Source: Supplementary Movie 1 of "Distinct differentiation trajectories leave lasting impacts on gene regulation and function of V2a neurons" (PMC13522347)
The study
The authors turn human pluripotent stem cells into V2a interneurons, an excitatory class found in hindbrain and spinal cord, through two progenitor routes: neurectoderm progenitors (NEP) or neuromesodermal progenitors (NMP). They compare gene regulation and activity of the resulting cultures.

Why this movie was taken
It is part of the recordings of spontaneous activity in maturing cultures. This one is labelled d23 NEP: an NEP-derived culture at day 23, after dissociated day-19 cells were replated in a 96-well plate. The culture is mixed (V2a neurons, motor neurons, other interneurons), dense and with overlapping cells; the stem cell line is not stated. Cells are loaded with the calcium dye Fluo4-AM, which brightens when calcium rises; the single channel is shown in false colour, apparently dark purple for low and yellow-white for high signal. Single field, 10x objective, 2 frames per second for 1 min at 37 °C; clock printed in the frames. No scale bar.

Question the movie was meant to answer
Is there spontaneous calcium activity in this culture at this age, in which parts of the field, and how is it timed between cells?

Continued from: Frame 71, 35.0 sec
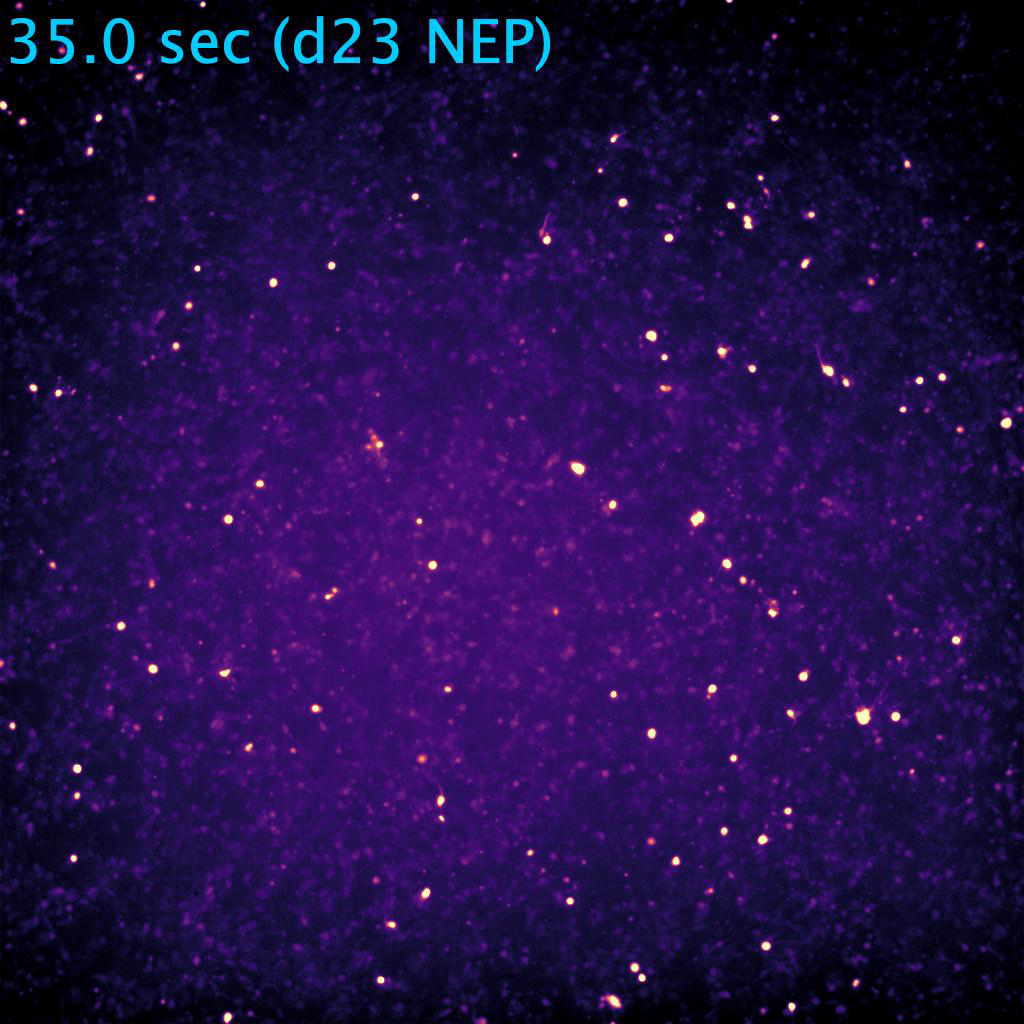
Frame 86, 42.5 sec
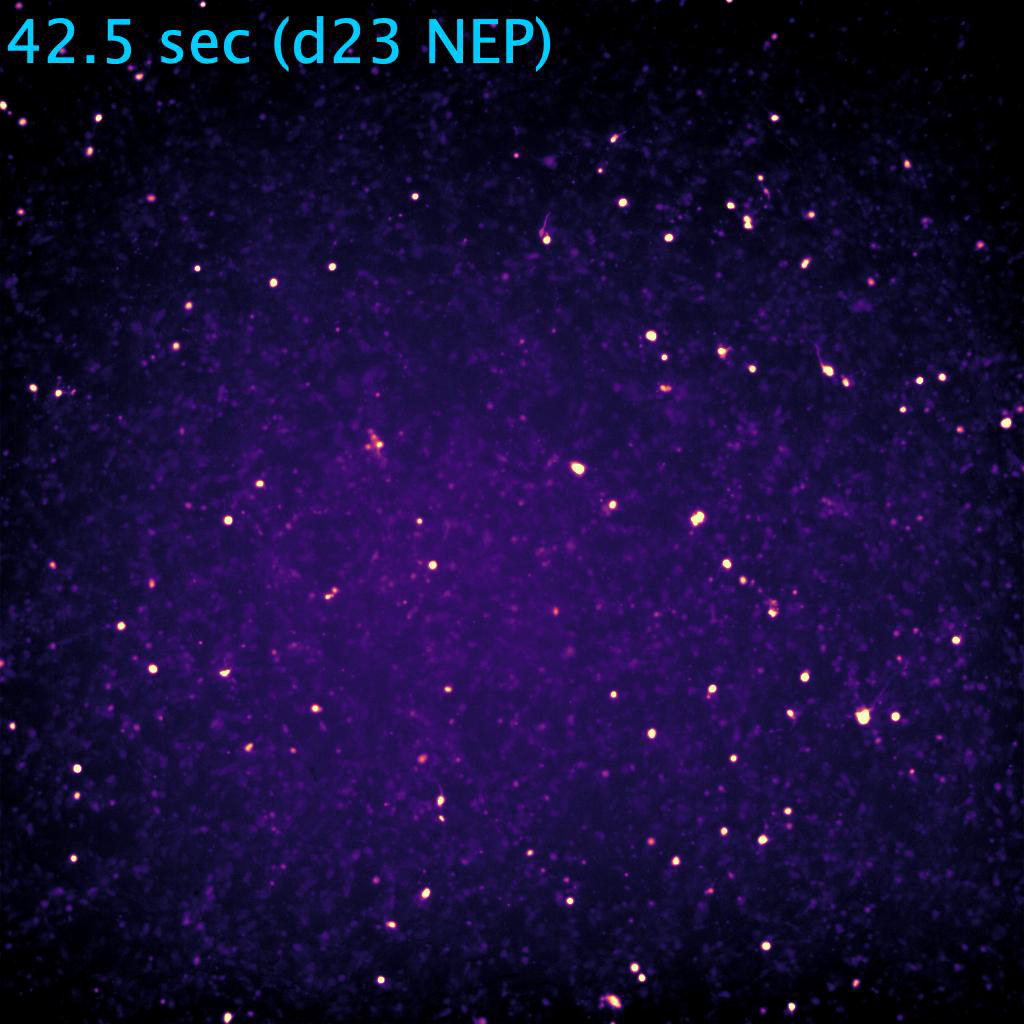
The network recovers from its second burst as pumps and exchangers bring calcium back toward rest across the whole culture. Fluo-4 falls in somata and neurite haze on both sides and in the centre, and less than a tenth of the burst's signal is left by about 37 s, much as after the first burst. The elongated cell near the edge sinks back into the carpet as well. After that only a slow, even decline remains, probably dye bleaching, though individual strongly lit somata take a few seconds longer to clear.

No shared rise or travelling front appears, and about 9.5 s after the burst began the network is probably still in its low-excitability phase. Single neurons nevertheless fire alone: a peripheral soma that flashed before the first burst does so weakly at 40 s. At 42.5 s, one dim soma beyond the central region, where the carpet is sparse, brightens abruptly and reveals a thin process while its neighbours stay quiet. It also took part in both bursts, so it probably is a living, connected neuron, but only the onset of its own event is seen. The near-saturated compact cells remain largely unchanged.

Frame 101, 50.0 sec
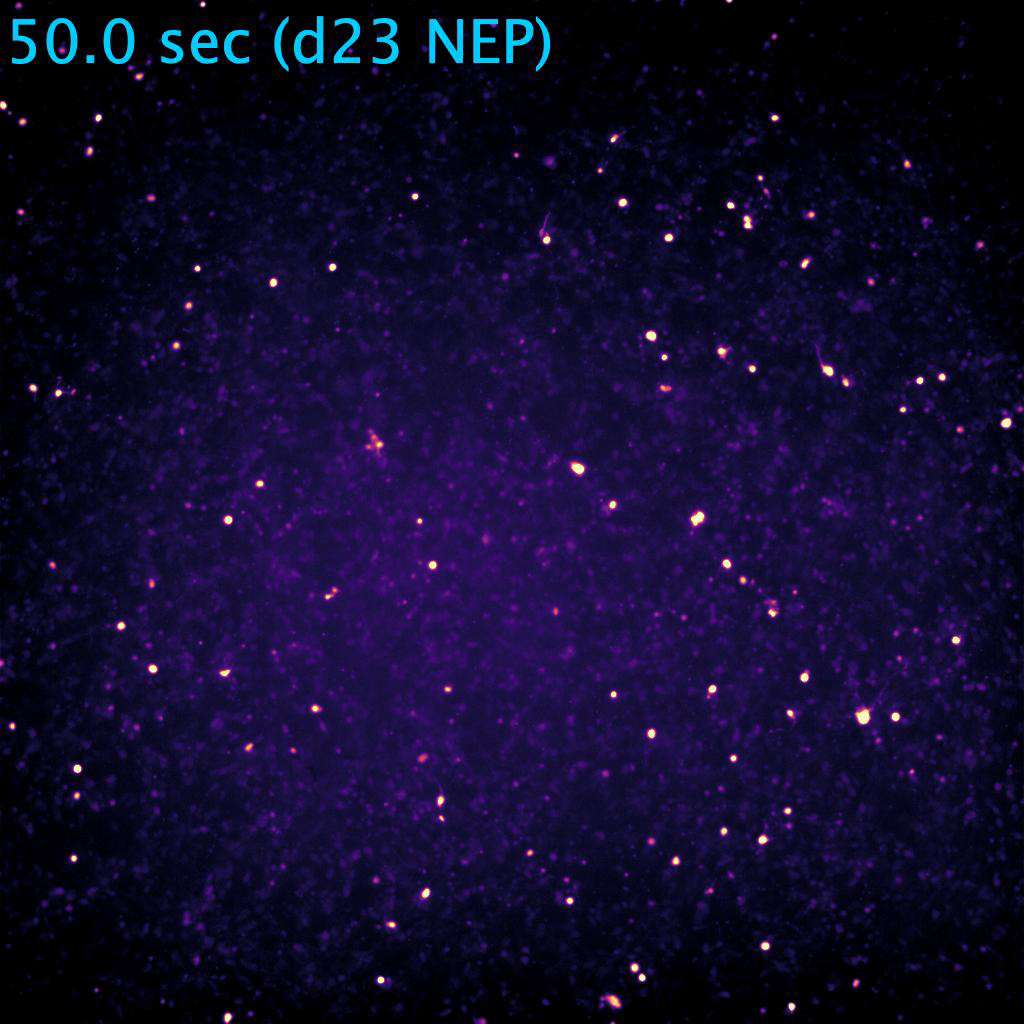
The network fires no burst, about 17 s after its second one began, while several neurons raise their calcium alone. The soma in the sparse carpet climbs for about 1 s, stays high until about 45 s and is still well above baseline at 50.0 s, which suggests prolonged firing or release from internal stores rather than a few spikes. A soma near the edge brightens by 48 s. A central soma rises within a single 0.5 s interval at 49.0 s and is already dimmer at 50.0 s, the fast rise and slower fall expected of a few action potentials. All three also joined the second burst, so the same neurons can fire both alone and with the network.

None recruits a visible group, so their output was probably too weak to ignite the network, or their targets were still recovering. The pause is still shorter than the 22 s between the two bursts.

One of the smaller compact, round cells behaves differently. It brightens between 43 and 44 s and holds a plateau to the end of this interval, although it had not answered either burst. A sustained rise of this kind is probably not spiking, and may reflect stress or store release in an immature cell or a non-neuronal one. Elsewhere Fluo-4 sinks evenly, probably through bleaching; the near-saturated compact cells show no clear transients.

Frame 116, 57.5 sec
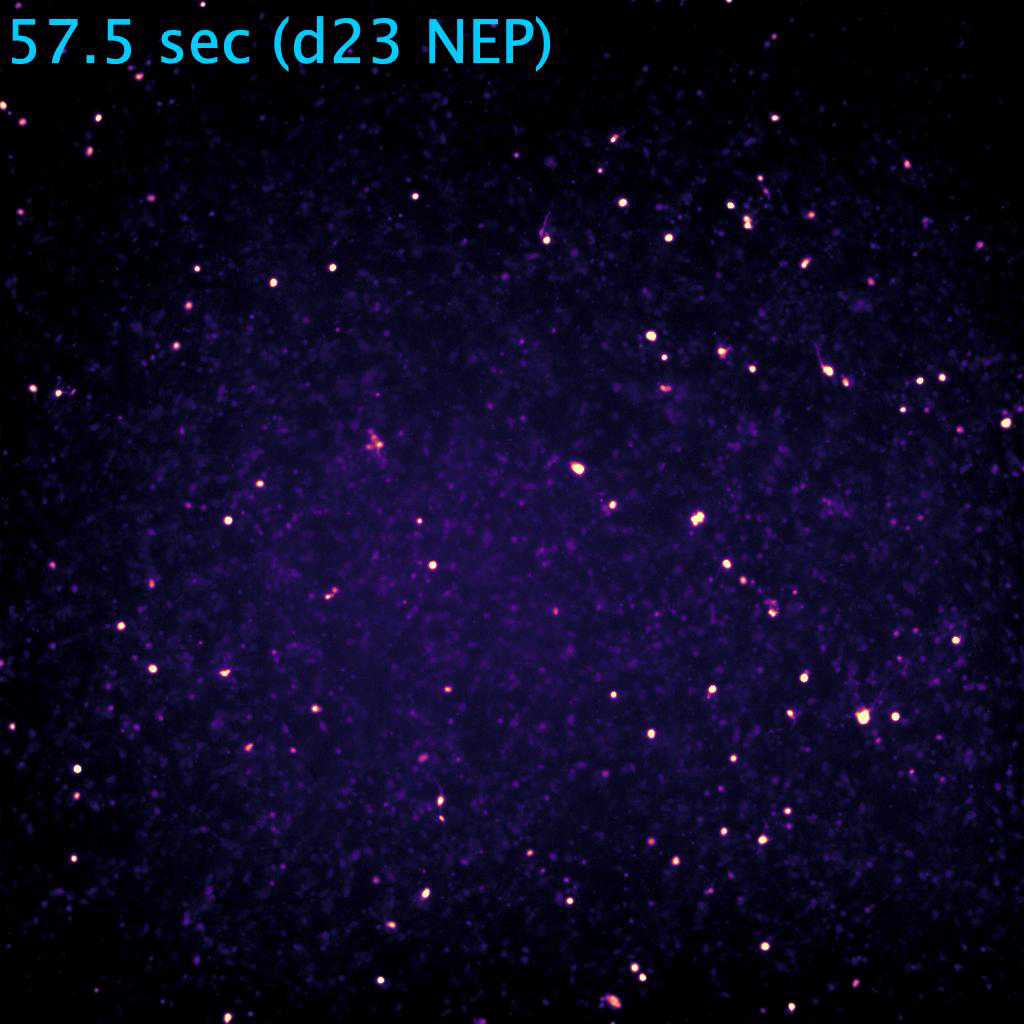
The network is still without a burst about 24.5 s after its second one began, longer than the 22 s between the two recorded onsets. A burst takes several seconds to fade, so one is unlikely to have been missed. This argues against a strict 22 s clock, but a loose rhythm that varies by a few seconds remains possible, as does chance ignition after recovery.

The central neuron that brightened alone returns to its baseline within about 7 s, completing an isolated calcium transient. The soma in the sparse carpet falls more slowly, with a shoulder around 53 to 55 s that suggests some renewed calcium entry. The compact cell that had held a plateau drops after 51 s and is nearly back to its earlier level by 57 s. New lone rises appear in a few scattered somata between about 51 and 54 s, one near the edge having also flashed alone earlier in the recording. None is followed by a group response.

Elsewhere Fluo-4 sinks smoothly in somata and neurite haze. So long after a burst, bleaching or dye loss probably dominates, though resting calcium could also be falling.

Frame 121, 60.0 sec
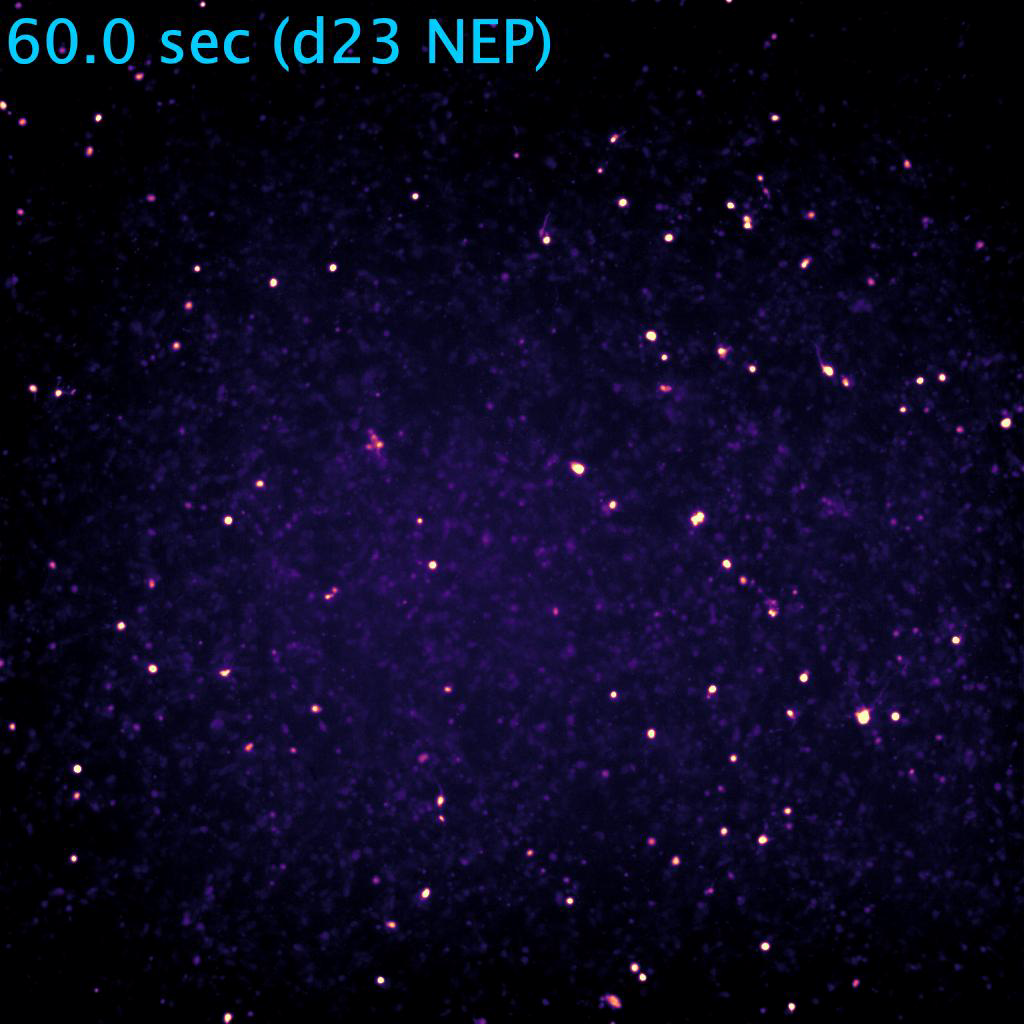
The network ends the recording between bursts, about 27 s after its second one began, but it is not silent. The central neuron that fired alone at 49 s does so again at about 58 s and is dimming by 60.0 s, once more without recruiting its neighbours. Its two lone events lie about 9.5 s apart, in the same long pause, so the cell could fire again well before the network did. The rest of the carpet shows no shared rise or travelling front, and its Fluo-4 signal dims only marginally, as dye bleaching would do. This pause already exceeds the 22 s between the two recorded onsets by about 5 s, so any rhythm is at best loose.

Over the minute, the culture showed two brief bursts spanning the whole field, each starting in a different place, and about 20 clear single-cell rises spread through the pauses. Cells firing within about 1 s of each other fit a network coupled by excitatory or electrical synapses, but without blockers or cell-type markers the movie cannot show that V2a neurons drive it.

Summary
Excitable, coupled neurons in this culture fire in brief shared bursts separated by long pauses, and a minority also fire alone in between. Calcium probably enters with action potentials, brightening Fluo-4, and is cleared over seconds. The first burst began at one corner at 11.0 s, crossed the field by 11.5 s and had mostly faded by 15 s. The second began faintly at 33.0 s in a different region, covered nearly all the field by 33.5 s, peaked last around the first burst's starting corner at 34.0 s, and was mostly gone by 37 s. No burst followed before 60 s. About 20 clear single-cell rises are scattered through the pauses, several in neurons that also join the bursts.

Fast synapses probably relay the bursts, using glutamate and perhaps acetylcholine from motor neurons or still-depolarizing GABA and glycine; electrical synapses could contribute. The carpet ends far dimmer than it began. Outside the bursts it falls smoothly at a nearly constant fractional rate, some less saturated compact cells dim too, and the study's three other recordings also dim over their minute. Bleaching therefore explains most of the loss, including the decline before 11 s, which gives no sign of a burst just before recording. A slow fall in resting calcium is not excluded.

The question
Yes, this culture is spontaneously active. Calcium rises across the whole field, in somata and neurite haze, at 11.0–11.5 s and again at 33.0–34.0 s. Each burst crosses the field within about 1 s, from a different starting region. Their onsets are about 22 s apart, and the final pause lasts at least 27 s, so no rhythm is established. Isolated firing is recurrent but limited to tens of cells, against more than a thousand local rises in a burst; one central neuron fired alone at 49.0 s and again at about 58 s. The movie answers clearly that activity is present, shared and also partly independent between cells. Two frames per second only roughly resolve where bursts start and how they spread, and the movie cannot identify the active cell types.

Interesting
The two bursts start in different places, and cells that led the first are among the last to peak in the second. The culture may have several ignition sites rather than one fixed pacemaker group, as cortical cultures do (PMC6554329). The difference is clear, but two events are few. Faster, longer imaging or a multielectrode array could map start sites, and blockers of glutamate, acetylcholine, GABA and glycine receptors and gap junctions could identify the coupling.

Neurons that fire alone do not visibly recruit a group, even late in a pause. The network may need several cells firing together, or its synapses may still be depressed. The lone transients are clear, their cause is not; in other spinal cultures asynchronous intrinsic spiking persists when AMPA receptors are blocked (PMC7198714). Blocking synaptic excitation here would show which cells fire by themselves, and optogenetic stimulation of small groups at different delays after a burst would measure recovery.

Compact bright cells, some with processes, never clearly joined a burst. Many may be stressed or dying, while others may be living cells with high calcium or dye load. One of the dimmer ones held a calcium plateau from about 43 to 51 s without answering either burst, so at least some can still change their calcium. Saturation could hide transients in the brightest. Death markers, a ratiometric dye and shorter exposures, followed by staining for CHX10 (V2a) and other cell-type markers, would help.

